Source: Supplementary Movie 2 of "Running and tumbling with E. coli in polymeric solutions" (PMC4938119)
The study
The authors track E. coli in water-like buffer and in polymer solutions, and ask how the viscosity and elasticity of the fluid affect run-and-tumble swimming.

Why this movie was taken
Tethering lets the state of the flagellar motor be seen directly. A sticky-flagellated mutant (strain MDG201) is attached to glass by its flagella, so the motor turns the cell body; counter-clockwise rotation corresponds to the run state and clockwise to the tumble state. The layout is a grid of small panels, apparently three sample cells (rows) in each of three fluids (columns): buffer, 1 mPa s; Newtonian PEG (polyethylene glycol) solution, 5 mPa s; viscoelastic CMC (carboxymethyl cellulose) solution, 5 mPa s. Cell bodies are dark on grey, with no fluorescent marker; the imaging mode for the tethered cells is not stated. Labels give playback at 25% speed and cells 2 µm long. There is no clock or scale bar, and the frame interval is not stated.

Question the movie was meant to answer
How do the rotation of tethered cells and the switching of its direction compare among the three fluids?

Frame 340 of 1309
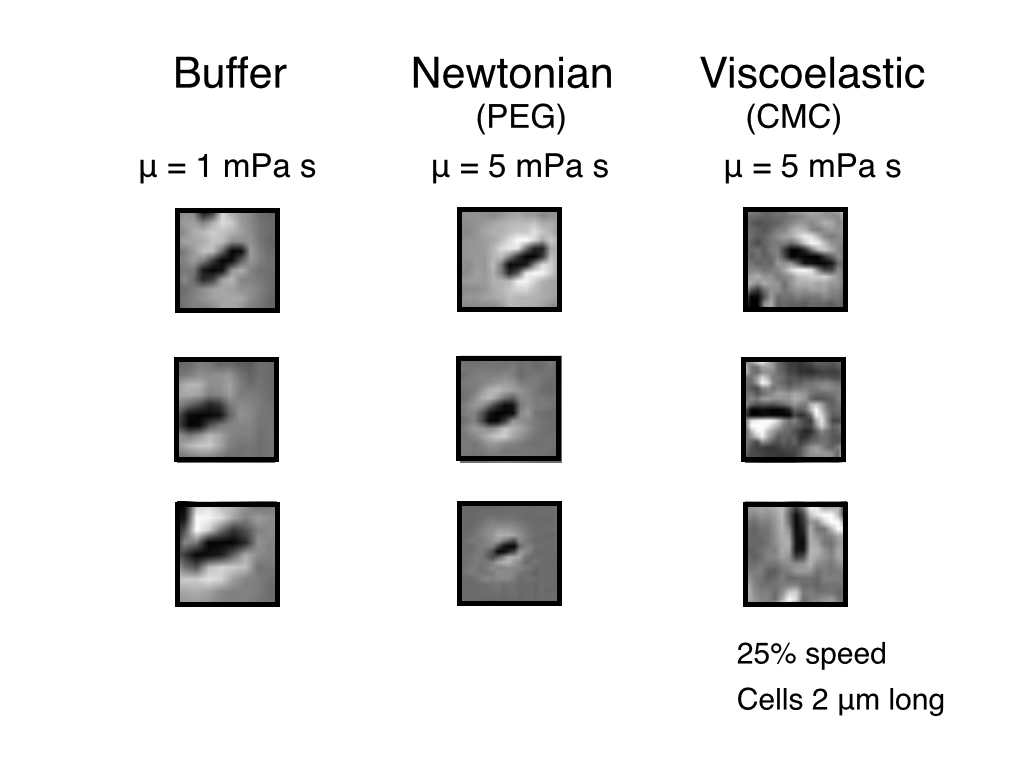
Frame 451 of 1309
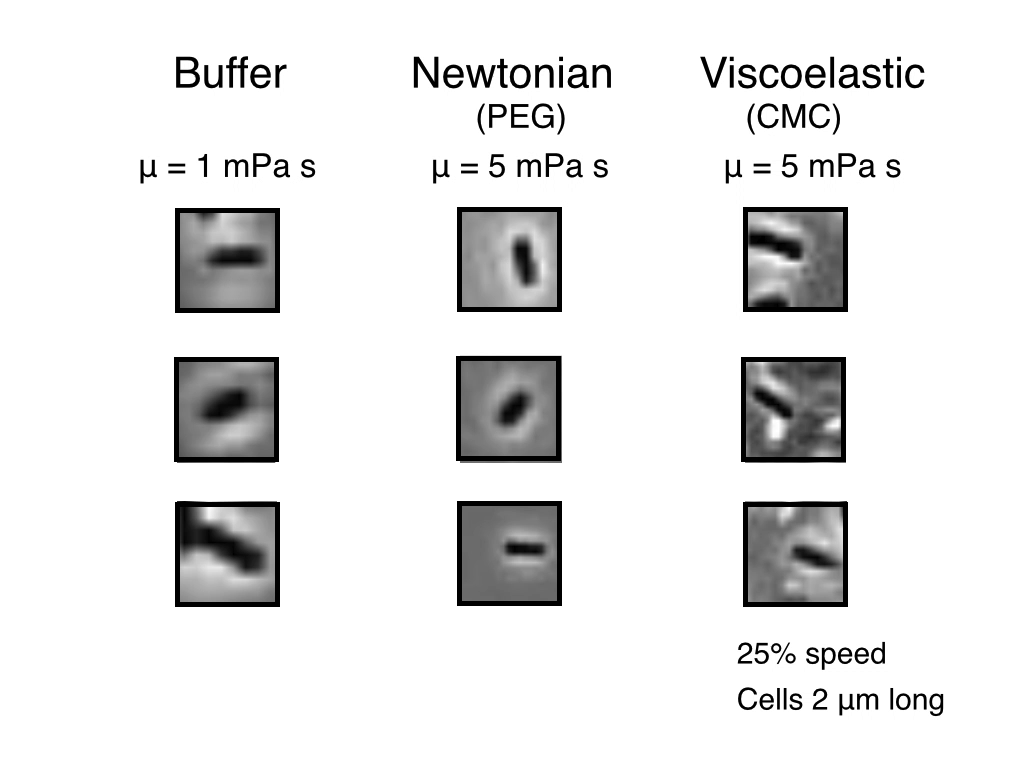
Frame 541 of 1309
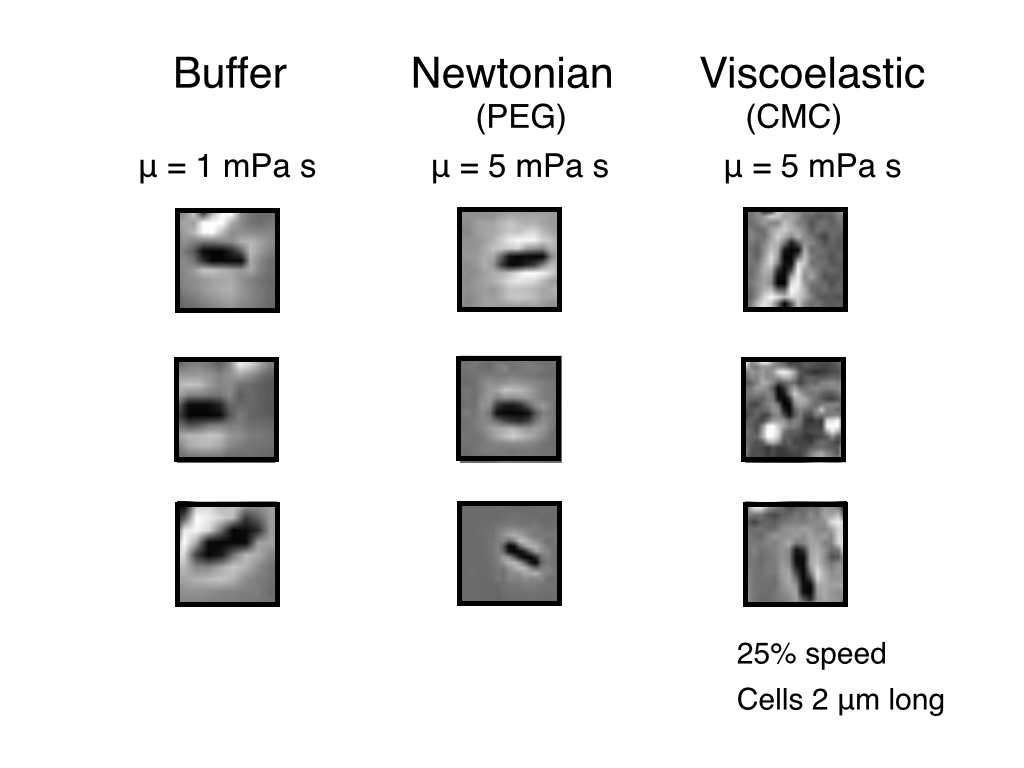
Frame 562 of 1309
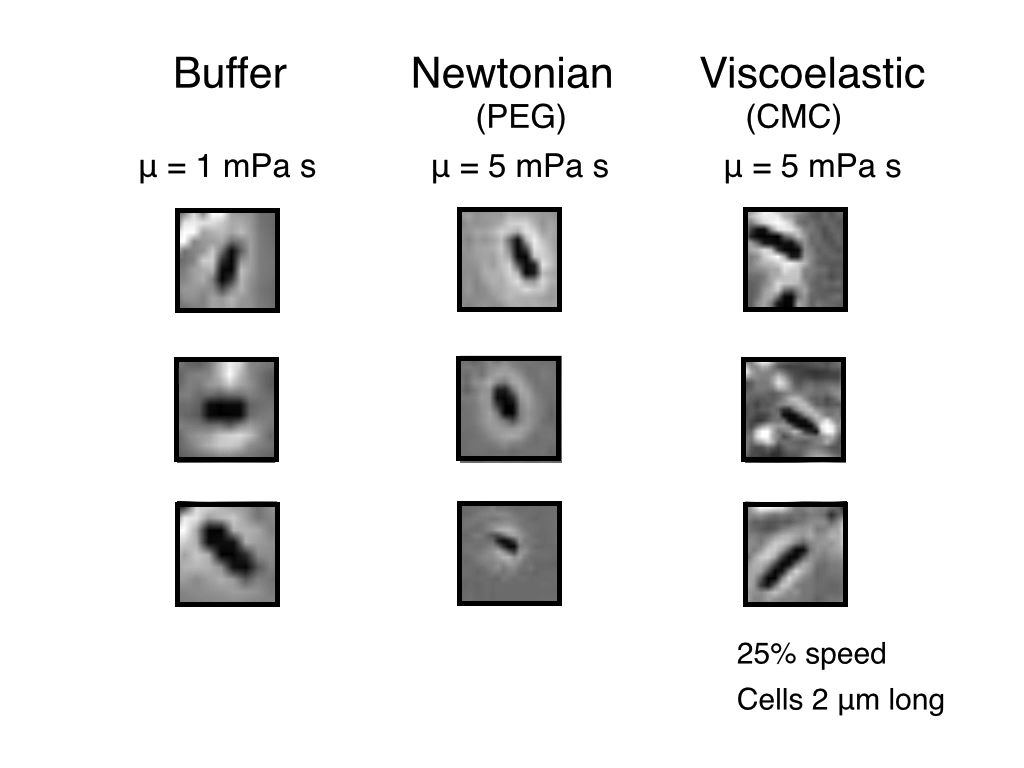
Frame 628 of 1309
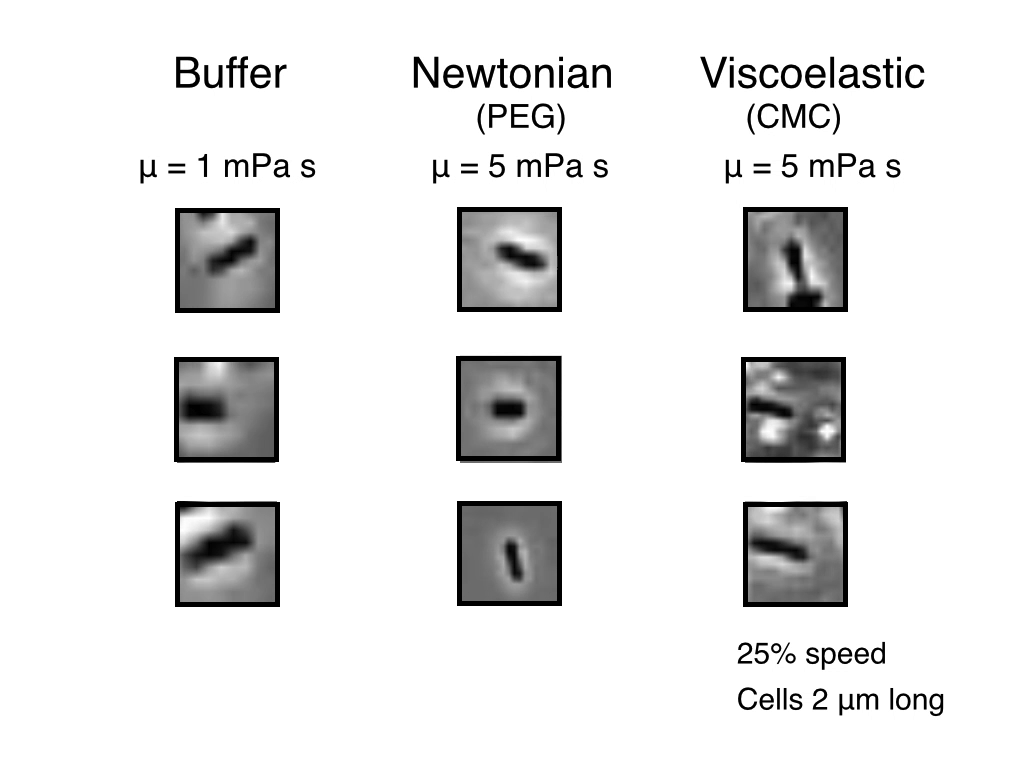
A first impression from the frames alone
A neighbouring cell seems to travel counter-clockwise around the tethered rotor, the same sense as the rotor. Seen: a dark body lies at the lower left of the rotor near frames 336-411, lower left to below it at 523-597, lower right at 634, beside it on the right at 709-746, at its upper right at 769-821, and is gone by 856. The rotor turns counter-clockwise for almost all of this time. Inference: a slow half-orbit in the rotor's own sense is what a cell carried or pushed by the rotor would do, so it could act as a tracer of the flow made by one flagellar motor in a viscoelastic fluid. Alternatives are slow swimming, drift, a succession of different cells, or repeated pushing by the free end. Earlier notes treat the neighbour only as a possible obstacle.

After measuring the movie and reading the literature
A spinning tethered bacterium carries one neighbour around
One loose bacterium beside a glass-tethered, spinning E. coli was carried about half-way around it in the spinning cell's direction, moving mostly when the spinning body swept past it.

What could not be shown comes first. This is one event. Of two neighbours that could be followed in the upper CMC panel, one was carried; the other stayed within about 1 px while the rotor turned on. The natural control, reversal in clockwise bouts, is underpowered: each bout in the tracked span was less than a turn and the change was within scatter. No tracer beads, clock or uncropped field exist here.

A tethered E. coli is a motor bolted to the glass; its body sweeps round like a paddle. A second, shorter cell enters at the lower left and leaves at the top. It is one body in the kept frames from about 307 to 800. Its bearing advances about 200 deg counter-clockwise, while the rotor is net counter-clockwise in every 60-frame block from 361 to 900. The first reader's observation is confirmed.

Does the rotor drive it? Probably. In frames 628-808, 153 of 162 deg of advance during counter-clockwise steps come with the rotor within 90 deg, a contrast no circular shift of the trace reproduces. Judged only with the rotor opposite, where the bodies do not merge, the bearing rises in 8 of 8 complete passes, 117 deg in all, against 21 deg between passes. Steps with the bodies less than 8 px apart carry 117 of 162 deg.

How it drives is not settled. Projected overlaps and a centre within the rotor's reach favour contact or very near flow over a smooth vortex, but contact is not seen directly. The neighbour also turns clockwise about its own centre. I first read that as gearing; the turning goes on at the same rate between passes, so that reading is withdrawn, and some activity of the neighbour itself stays possible. Its motion along and across its axis does not discriminate. Nothing measured bears on elasticity, so a tracer of flow in a viscoelastic fluid is not supported as stated. A buffer example is aliased.

The source paper already plots the general phenomenon: in Fig. 6A and Movie 3 an untethered DNA molecule circles a tethered cell in its sense, attributed to hydrodynamic interaction; SI-Figure 8 shows the DNA stretching. I found no mention of the neighbouring cell in the passages read or the supplement. The nearest paper I opened is therefore the source itself; PMC13086583 concerns free swimmers turning discs.

Verdict: real, probably rotor-driven, a single new case of a known kind. Uncropped recordings with beads inside and outside the swept circle, in all three fluids and with long clockwise bouts, would decide the mechanism.

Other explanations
Swimming or other activity of the neighbour, alone or together with the rotor: about 12%. For: its own turning runs at the same rate during and between passes, and it moves somewhat more along its axis than across (12 against 9 px per 27 frames, ratio 1.34), though this is inside the random range 0.58-1.74. Against: its travel is pass-locked, 8 of 8.
Drift or stage motion: about 2%. The pivot stays put, the path curves through about 200 deg, and the right-edge neighbour is still, though only late in the movie.
Different cells in succession: about 2% for frames 340-800, since one body is visible in the kept frames. Bodies seen before about 250 and after 850 may be other cells.
Fit bias from overlap: about 4% as a full account. It can exaggerate steps, but the opposite-phase positions still progress.
Steady travel through reversals: bearing -32 to -37 deg in 709-721 and 54 to 48 in 787-796 are a halt or slight retreat; 514-529 crept up about 6 deg at the clipped edge during a partial CW bout. Together these decide nothing.
Short tether on the neighbour: its centre moves 86 px, about two rotor reaches, which a short tether would not allow.

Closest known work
PMC4938119 (opened; the source paper) is the nearest. Same: an untethered object circles a tethered E. coli in the rotor's sense, attributed to the rotor's flow. Differs: DNA in buffer there; here a whole cell in CMC, within the rotor's reach, advancing mostly at rotor passage. What is left as new is only this single cell-on-cell example and its stepwise advance.
PMC13086583 (opened, passages): torque dipoles of swimming E. coli turn discs without contact. Same: flagellar torque moves a nearby body. Differs: free swimmers, fabricated discs.
PMC9568603 (opened, only the header came back; no comparison possible). PMC6203773 and PMC7614617 (search listing only): vortex or rotation-driven flows.
Ten searches listed no nearer case; they match titles and abstracts only.

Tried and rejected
Gear-like counter-rolling: withdrawn, because the neighbour's turning proceeds at the same rate with the rotor near and away. 'Ten passes': corrected to eight complete CCW passes. Threshold track alone is unreliable when bodies merge; joint fit and opposite-phase analysis added. Turn counting by antiphase crossings and the 514-529 'advance per turn' in a check: discarded, since the first mixes frames around a CW bout and the second divides by almost no net turning. Buffer panel as replicate: aliased. In-between frames: unavailable. Radial power law (slope -4.9): not used as evidence for a flow law. Along/across-axis motion: ratio inside the random range, so uninformative. No real-time speed or diffusion comparison, because the frame interval is not stated.

